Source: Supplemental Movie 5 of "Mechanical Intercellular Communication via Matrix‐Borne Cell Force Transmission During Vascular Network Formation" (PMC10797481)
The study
The authors place human umbilical vein endothelial cells (HUVECs) on synthetic electrospun dextran methacrylate (DexMA) fibres carrying the adhesive peptide RGD and suspended over microfabricated wells. They vary the properties of the fibres and film how the cells behave.

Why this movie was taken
Two single cells are patterned 200 µm apart on one suspended matrix whose fibres were already aligned when they were made. Two conditions are filmed, low stiffness and high stiffness, set by the degree of fibre crosslinking. Cyan is LifeAct-GFP, which reports F-actin and shows the cell bodies; magenta is rhodamine-labelled DexMA fibres. Confocal timelapse over 12 h, with methods giving one image every 10 min, shown as maximum intensity projections. A title card reads "Low Stiffness Aligned"; the high stiffness clip probably follows it, but that order is not confirmed. The printed clock appears to be hours:minutes and reads 12:00 in the last frame. Scale bar 200 µm.

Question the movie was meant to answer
On pre-aligned fibres, how do the two cells and the fibres around them behave over 12 h, and does this differ between low and high stiffness?

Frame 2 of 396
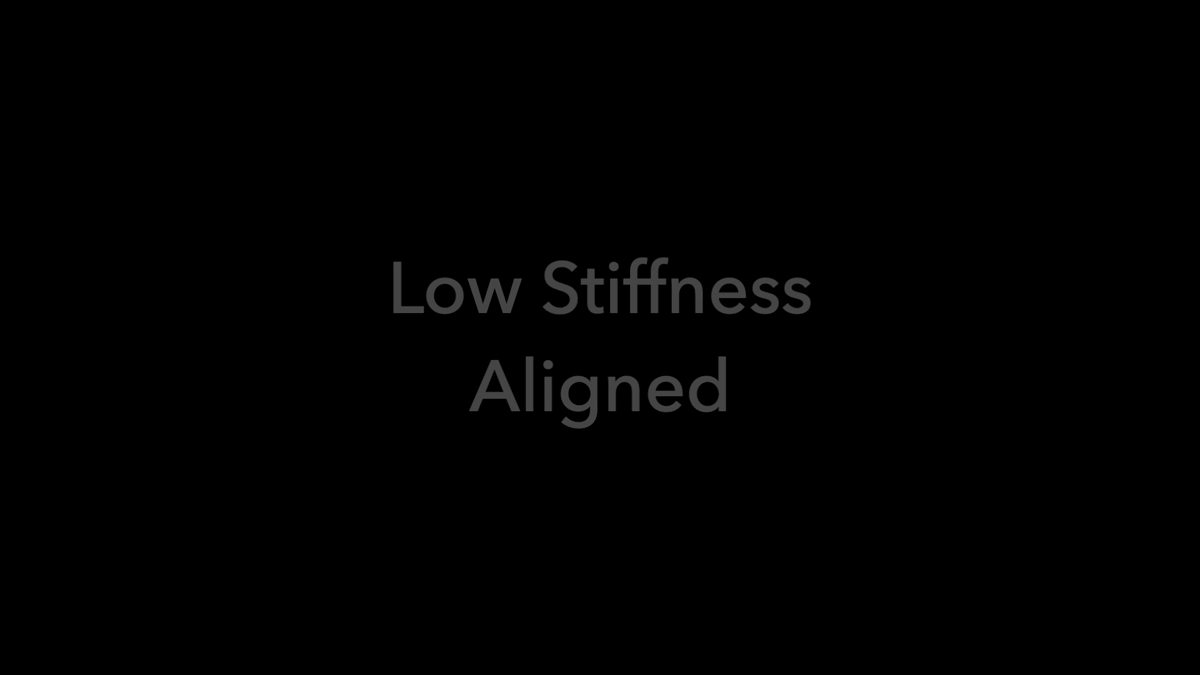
Two human umbilical vein endothelial cells are about to be followed on a suspended bed of dextran methacrylate fibres, which stands in for fibrous extracellular matrix. The cells should grip the fibres through integrins that bind the RGD peptide. Inside each cell, actin polymerisation pushes protrusions outward while myosin II pulls on actin bundles anchored at the adhesions, so a fibre that yields is drawn toward the cell. LifeAct-GFP will report F-actin and cell shape, and rhodamine will show where fibres move, but neither measures force directly.

In other work, endothelial cells elongate along aligned fibres by contact guidance, and cells on compliant matrices can sense a neighbour through the strain it creates. Here the fibres are aligned from the start, so the cells need not build an aligned path between them. The experiment can therefore ask whether two cells 200 µm apart extend, migrate or connect along existing tracks, and whether this still depends on how easily the fibres deform. Lightly crosslinked fibres should probably be recruited more readily than stiff ones.

No cell or fibre is visible yet: the title card only identifies the low stiffness, aligned condition, so the starting shape, spacing and fibre tension remain unknown.

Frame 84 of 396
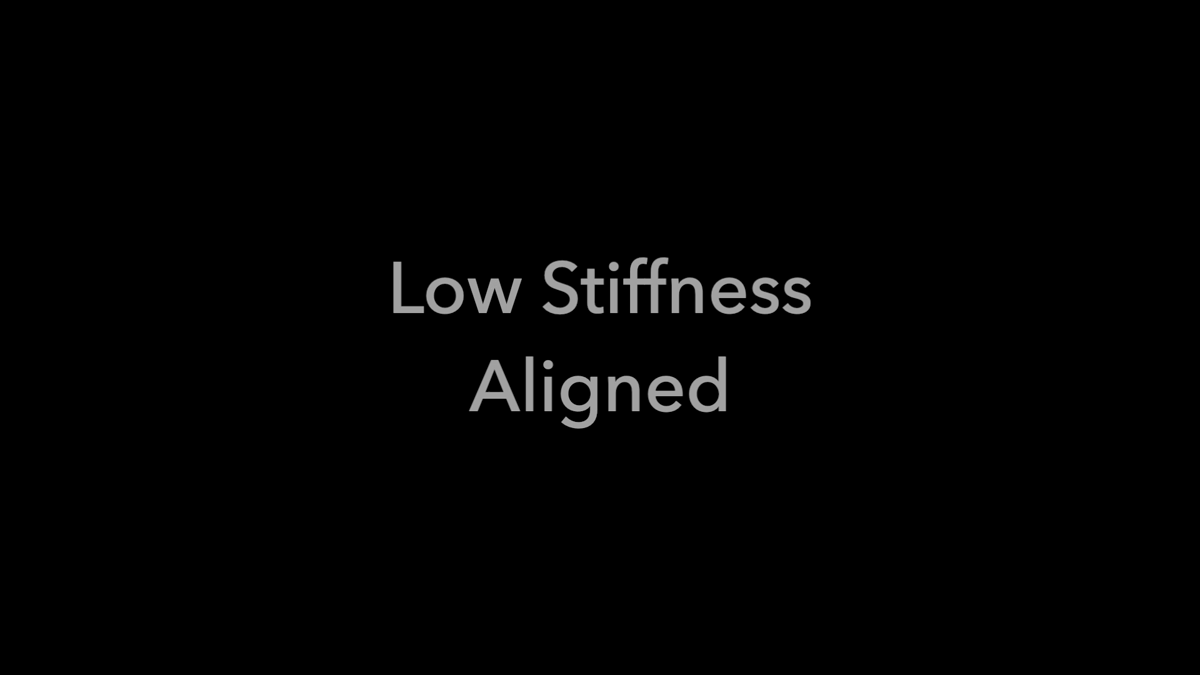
The endothelial cells and their fibres have not yet come into view, so this interval says nothing about how they behave: only the title card for the low stiffness, aligned condition has been shown, and no experimental time can be assigned to it.

The first images of the cells will matter because HUVECs may already have attached and begun spreading before filming starts. If they are still rounded, any later elongation can be timed from the start of the movie. If they are already stretched along the fibres, contact guidance probably acted earlier. Likewise, fibres already bunched or bent beside a cell would suggest that actomyosin pulling had begun, although unevenness left from electrospinning could look similar, so displacement over time will be the stronger evidence.

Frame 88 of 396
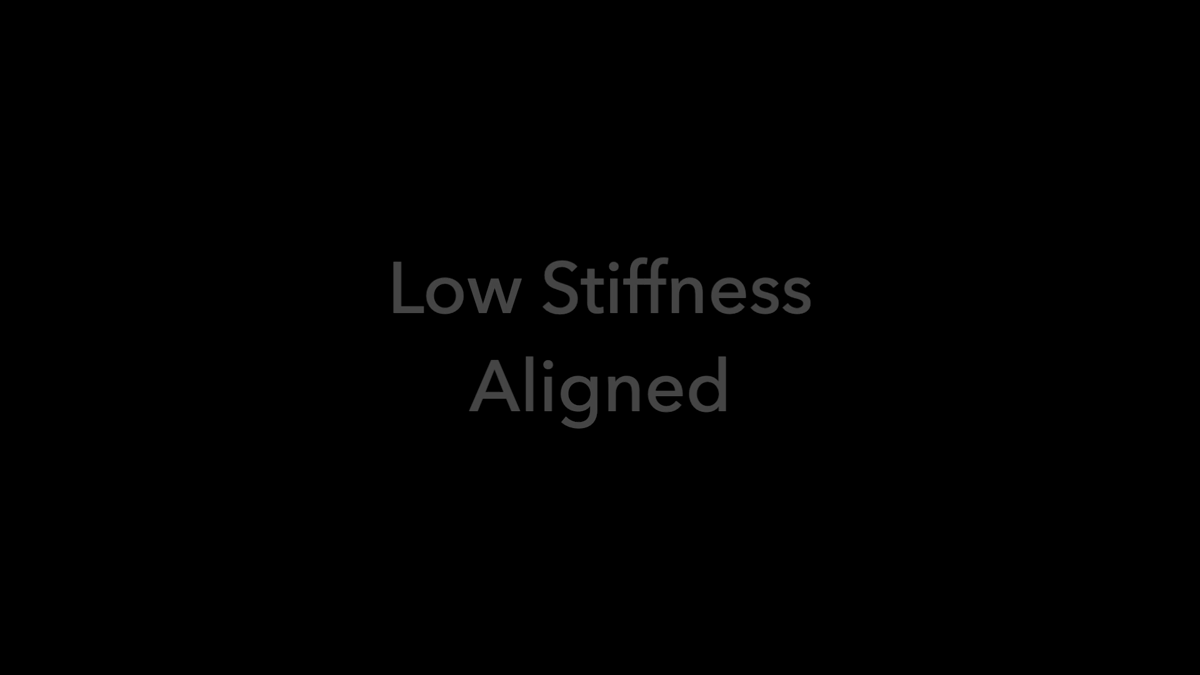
The endothelial cells and fibres are still out of view, so nothing can be said yet about adhesion, protrusion or pulling on the soft aligned matrix. The low stiffness title is only fading out, which is an edit and carries no experimental time.

Once the pair appears, the direction of fibre movement will be worth as much as its amount. A cell pulling along the alignment axis loads fibres lengthwise, where they resist stretching, and could probably pass tension to its neighbour if the same fibres run beneath both. A cell pulling across that axis would bend fibres sideways and gather them together, which thin, lightly crosslinked fibres should resist much less. Fibres drawn in from the flanks would therefore point to recruitment by actomyosin contraction, whereas cells lengthening over fibres that stay put would point mainly to contact guidance.

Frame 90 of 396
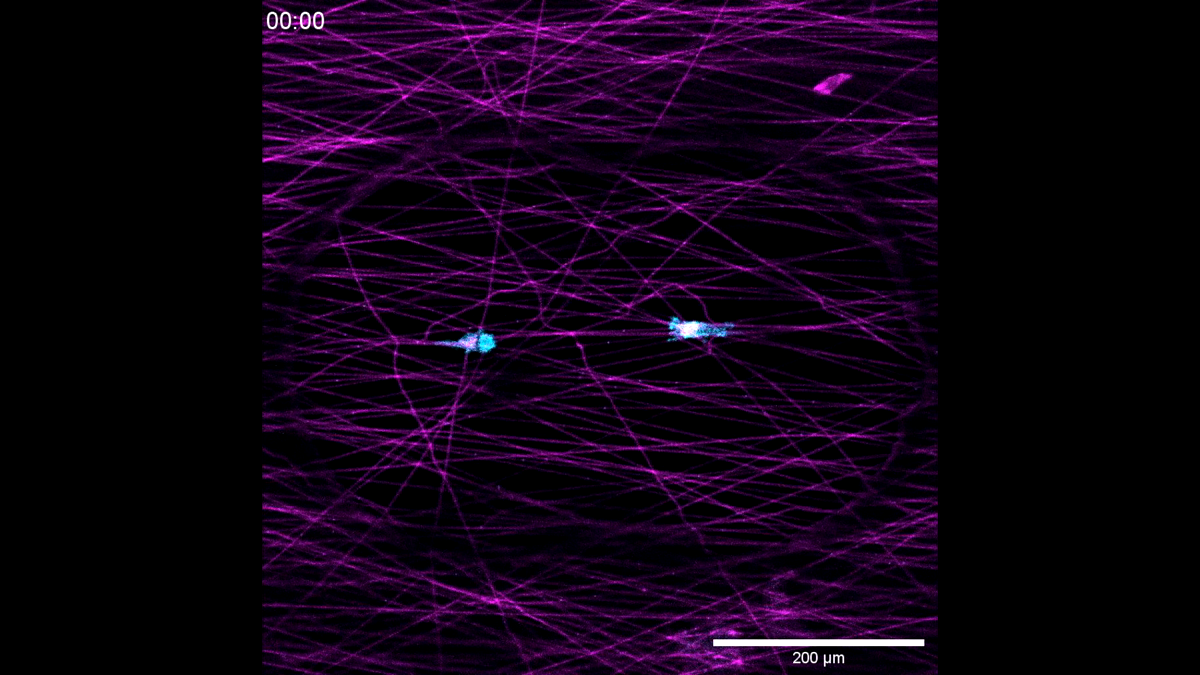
Both endothelial cells have already attached and begun to polarise along the fibres by 00:00, so contact guidance probably started before filming. They sit about 200 µm apart over the open well, each roughly 60 µm long and only narrowly spread. The left cell keeps a rounded, F-actin-rich body facing its neighbour and sends a thin process the other way along a fibre, while the right cell lies lengthwise with short, ragged protrusions at both ends.

A strand of aligned fibres runs between them, a possible track and mechanical link. Several stray oblique fibres kink where they meet this line or bend in toward a cell, and rhodamine is concentrated within both cell bodies. Early actomyosin pulling could have gathered soft fibres there, although spinning irregularities, dye uptake or signal overlap could look the same in one projection. Inward movement of those kinks over the coming hours would favour pulling.

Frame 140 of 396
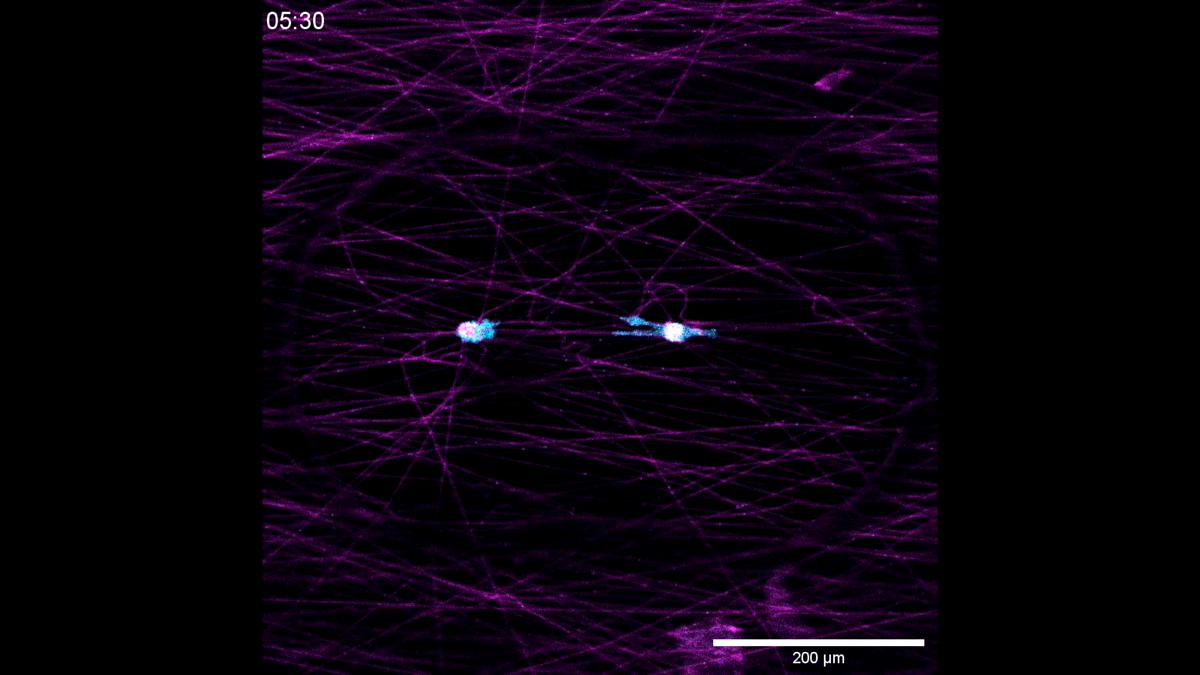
The two endothelial cells pull on each other through the soft fibres before they touch. From 00:10 the right cell has two thin processes reaching toward its neighbour, and by 00:50 fibres beyond it have moved about 10 µm inward while several oblique fibres curl or slacken. The left cell loses its rear process by 00:30. By 01:30 the right cell's processes have shortened to one broad stub.

Within the next 10 min that stub is lost and the right cell rounds up. The bodies spring apart, the right by roughly 15–20 µm and the left by about 9 µm, and the fibres beside them recoil outward by 5–10 µm. Adhesions or a fibre attachment probably failed, releasing actomyosin tension stored along the connecting strand. The right cell then stays round until about 05:00 and the fibres move only a few micrometres; mitosis is unlikely, since over three hours pass without division.

By 05:30 it has again sent out two inward processes of about 50 µm and a shorter outward one. As it does so, the left cell, showing only a ragged F-actin edge, is drawn about 8 µm inward together with its neighbouring fibres. The tension has probably been rebuilt, although the cells have not made contact.

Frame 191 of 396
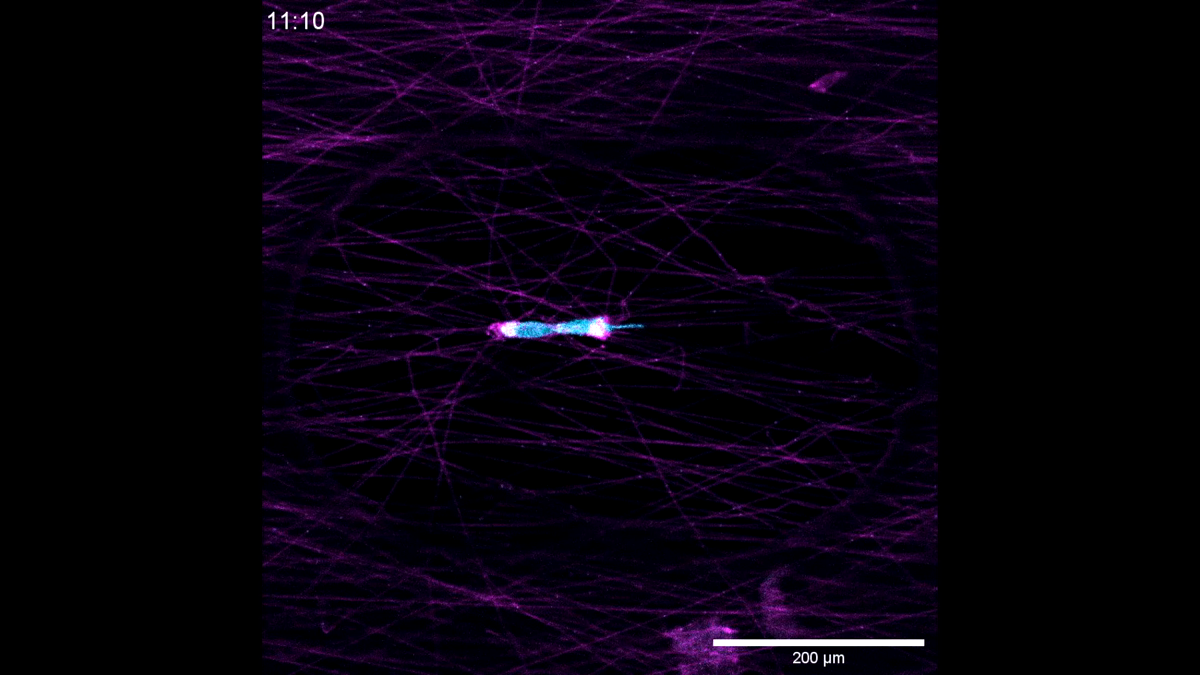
The two endothelial cells make contact after a tug through the soft fibres, then contract and relax together as a pair. Between 05:30 and 06:00 the left cell is drawn a further 15 µm inward, with no visible process of its own, along with the fibres around it. By 06:10 the right cell loses its outer process and its body jumps about 30 µm inward, while the left cell relaxes back by about 15 µm over the next half hour. Such paired movements fit tension passing along the connecting strand.

The right cell's leading process meets the left cell by 07:20, forming a continuous F-actin bridge. Within the next hour the bodies close from about 130 to 40 µm, the right one moving roughly 50 µm and the left 35 µm. Fibres on both outer flanks shift inward by more than 10 µm and others curl around the pair, so actomyosin hauling of fibre probably contributes more than ordinary crawling. The region beyond the right cell thins out more than bleaching explains.

The pair then fluctuates: about 75 µm long at 08:20, 110 µm at 08:50 as fibres recoil outward, 80 µm at 09:40, and about 135 µm at 11:10 including a thin outward process. Rhodamine increasingly caps the outer ends, suggesting recruited fibre, though uptake remains possible. LifeAct cannot show whether adherens junctions formed.

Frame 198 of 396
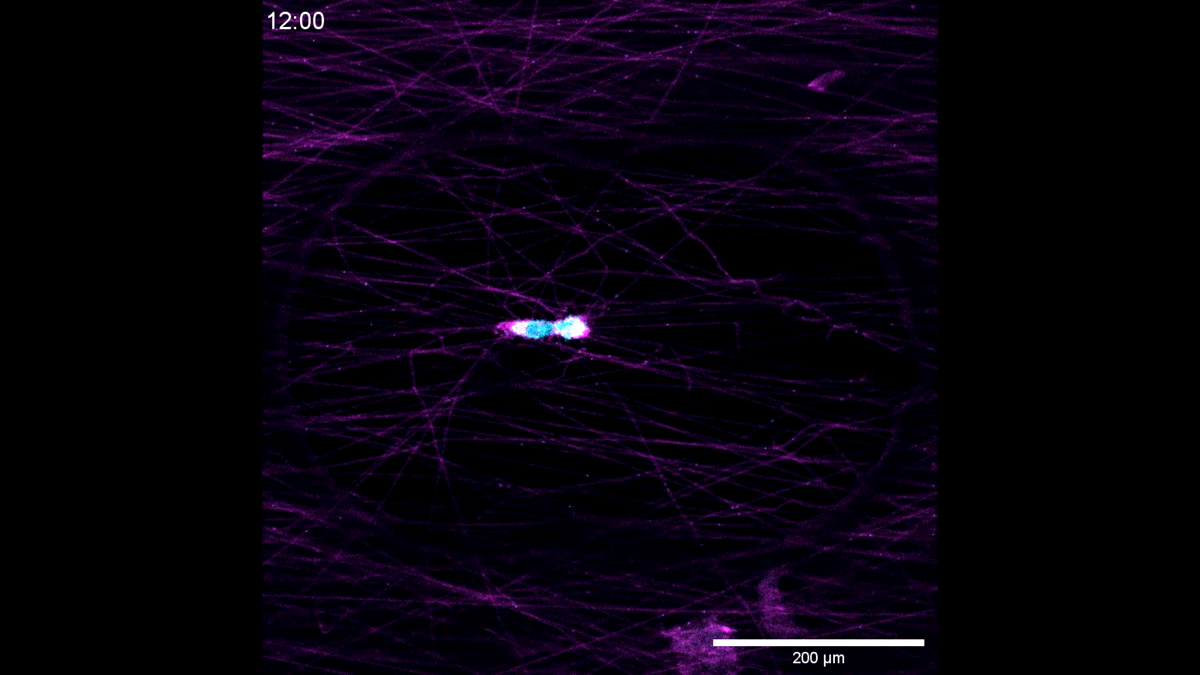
The contact between the endothelial cells proves reversible: the pair briefly loses its visible F-actin bridge, then reconnects and contracts. By 11:20 both bodies have moved apart, the right by about 15 µm behind its leading process and the left by about 6 µm the other way, leaving roughly 35 µm between them, still spanned by a fibre strand. Fibres beside both cells relax outward by about 4–9 µm in the same step. Weakening of the bridge probably released tension and let the stretched matrix pull the cells apart, helped by the right cell's outward protrusion.

The gap shrinks to about 12 µm by 11:30 as the outward process disappears, and a thin F-actin bridge has returned by 11:40. The waist thickens by 11:50, and by 12:00 both cells are pressed together in a compact pair about 80 µm long, the right one rounded. Loss of outward grip probably let actomyosin pull the right cell back. A membrane tether too thin to see could have survived the gap.

Fibres on both flanks shift inward by about 5–9 µm from 11:20 to 11:50, supporting mechanical coupling. The rhodamine caps travel with the cells, so they could be gathered fibres or internalised label. On these soft aligned fibres, contact does not yield a stable, extended pair within 12 h.

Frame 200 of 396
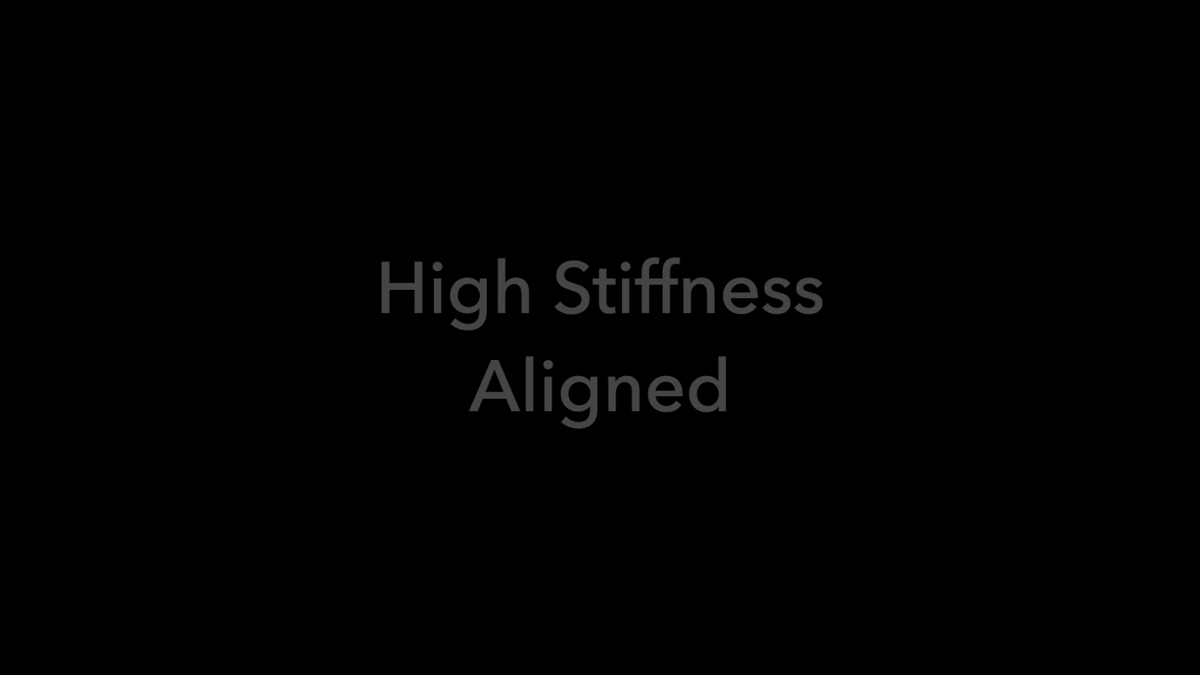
The low stiffness record ends with the two endothelial cells pressed together at 12:00, and a new title now confirms that the high stiffness, aligned condition follows. No cell or fibre of this second matrix is visible yet, so it will presumably show a different pair of cells, starting from its own time zero.

More crosslinking should leave RGD-mediated contact guidance available while making each fibre harder to bend or stretch. If the soft pair closed its gap because actomyosin hauled in yielding fibres, cells on stiff fibres should draw in fewer of them, and firmer anchorage could probably support longer, steadier protrusions. If they still find each other, migration along existing tracks would be enough without much fibre recruitment. One pair per condition can illustrate such a difference but cannot separate it from ordinary cell-to-cell variation.

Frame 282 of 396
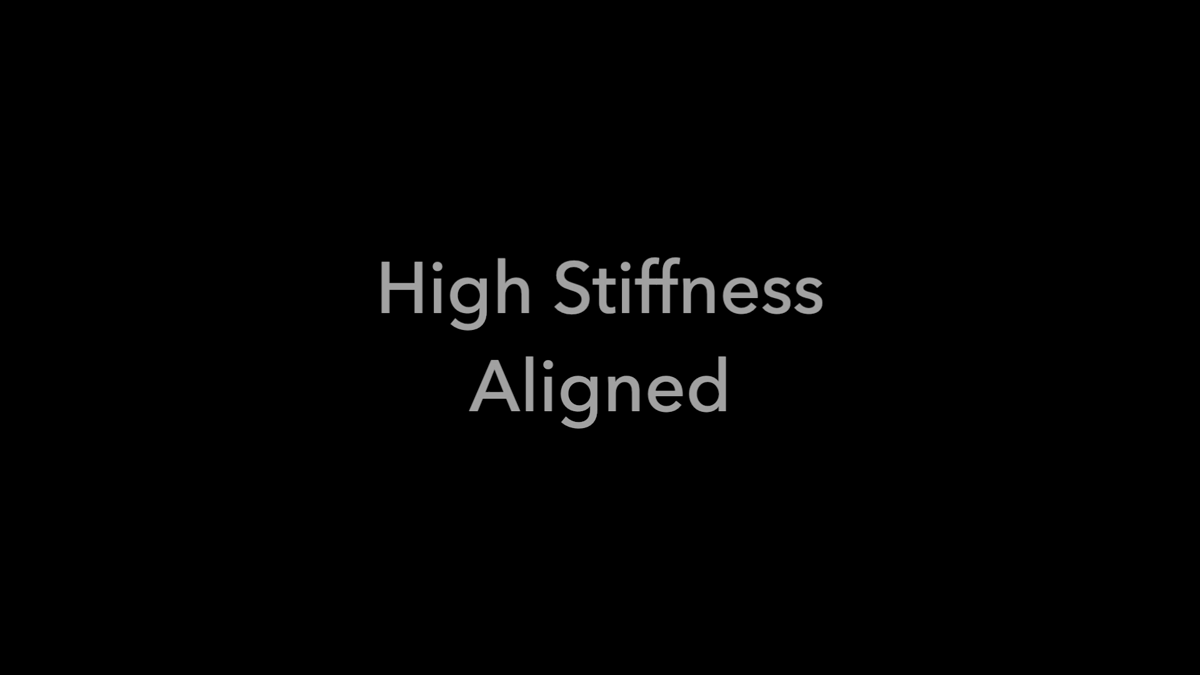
The cells and fibres of the stiff aligned matrix are still out of view, so this interval adds nothing about how they behave. Only the high stiffness title has been shown, and it carries no experimental time.

The soft pair suggests what to compare once the new cells appear. There, the right cell repeatedly lost its protrusions and rounded up, oblique fibres went slack, and the pair ended as a compact contact. If yielding fibres caused this, cells on stiffer fibres should keep their processes longer, because adhesions under load probably mature better when the anchor does not give way, and the surrounding fibres should stay straight. If the stiff pair also rounds up and retracts, the behaviour more likely reflects the cells themselves, or narrow tracks offering few adhesion sites. Cells already elongated at 00:00 would mean any difference in spreading arose before filming.

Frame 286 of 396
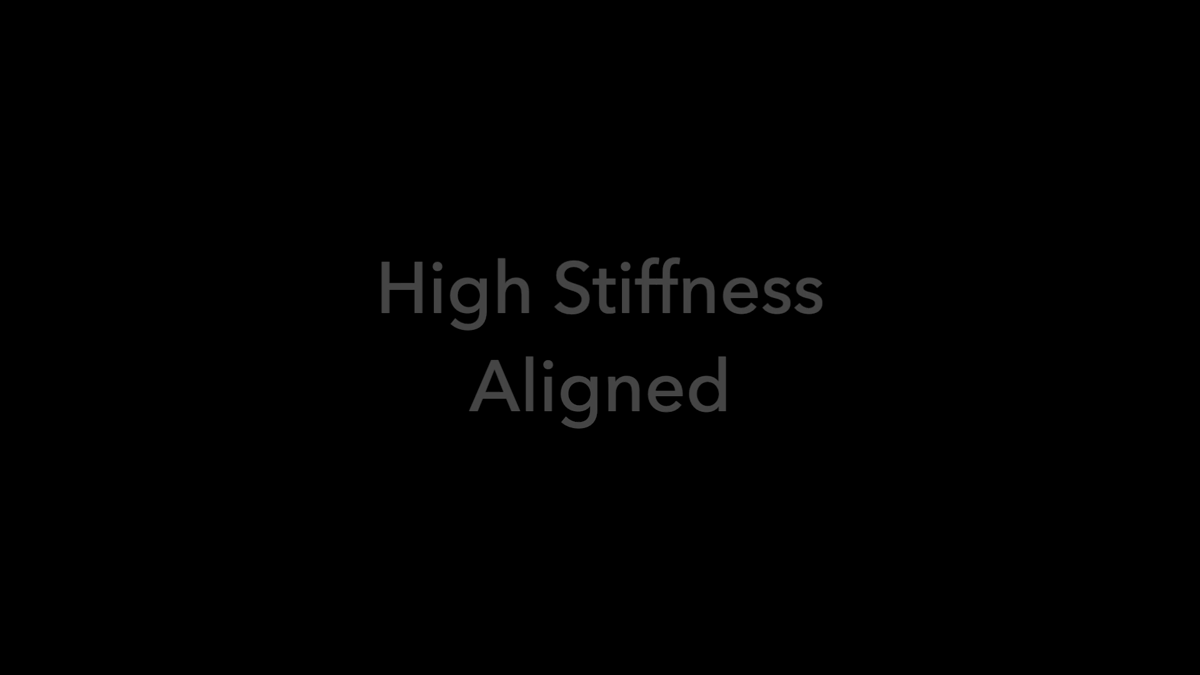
The endothelial cells and stiff fibres remain out of view, so this interval reveals nothing about adhesion, protrusion or contraction; the high stiffness title is only fading out, and no experimental time passes.

One caution applies once this pair appears. Fibre displacement depends on both how hard a cell pulls and how readily the fibre yields, so fibres that stay still would not show that actomyosin is weak. In other work, many adherent cells build larger adhesions and pull harder on stiffer supports, so these cells could carry more tension while moving their fibres less. The cells' own shape will probably be more informative: taut, straight-edged processes that hold their length would suggest tension balanced by firm anchorage, whereas sudden recoil of a process would suggest that its adhesions had failed.

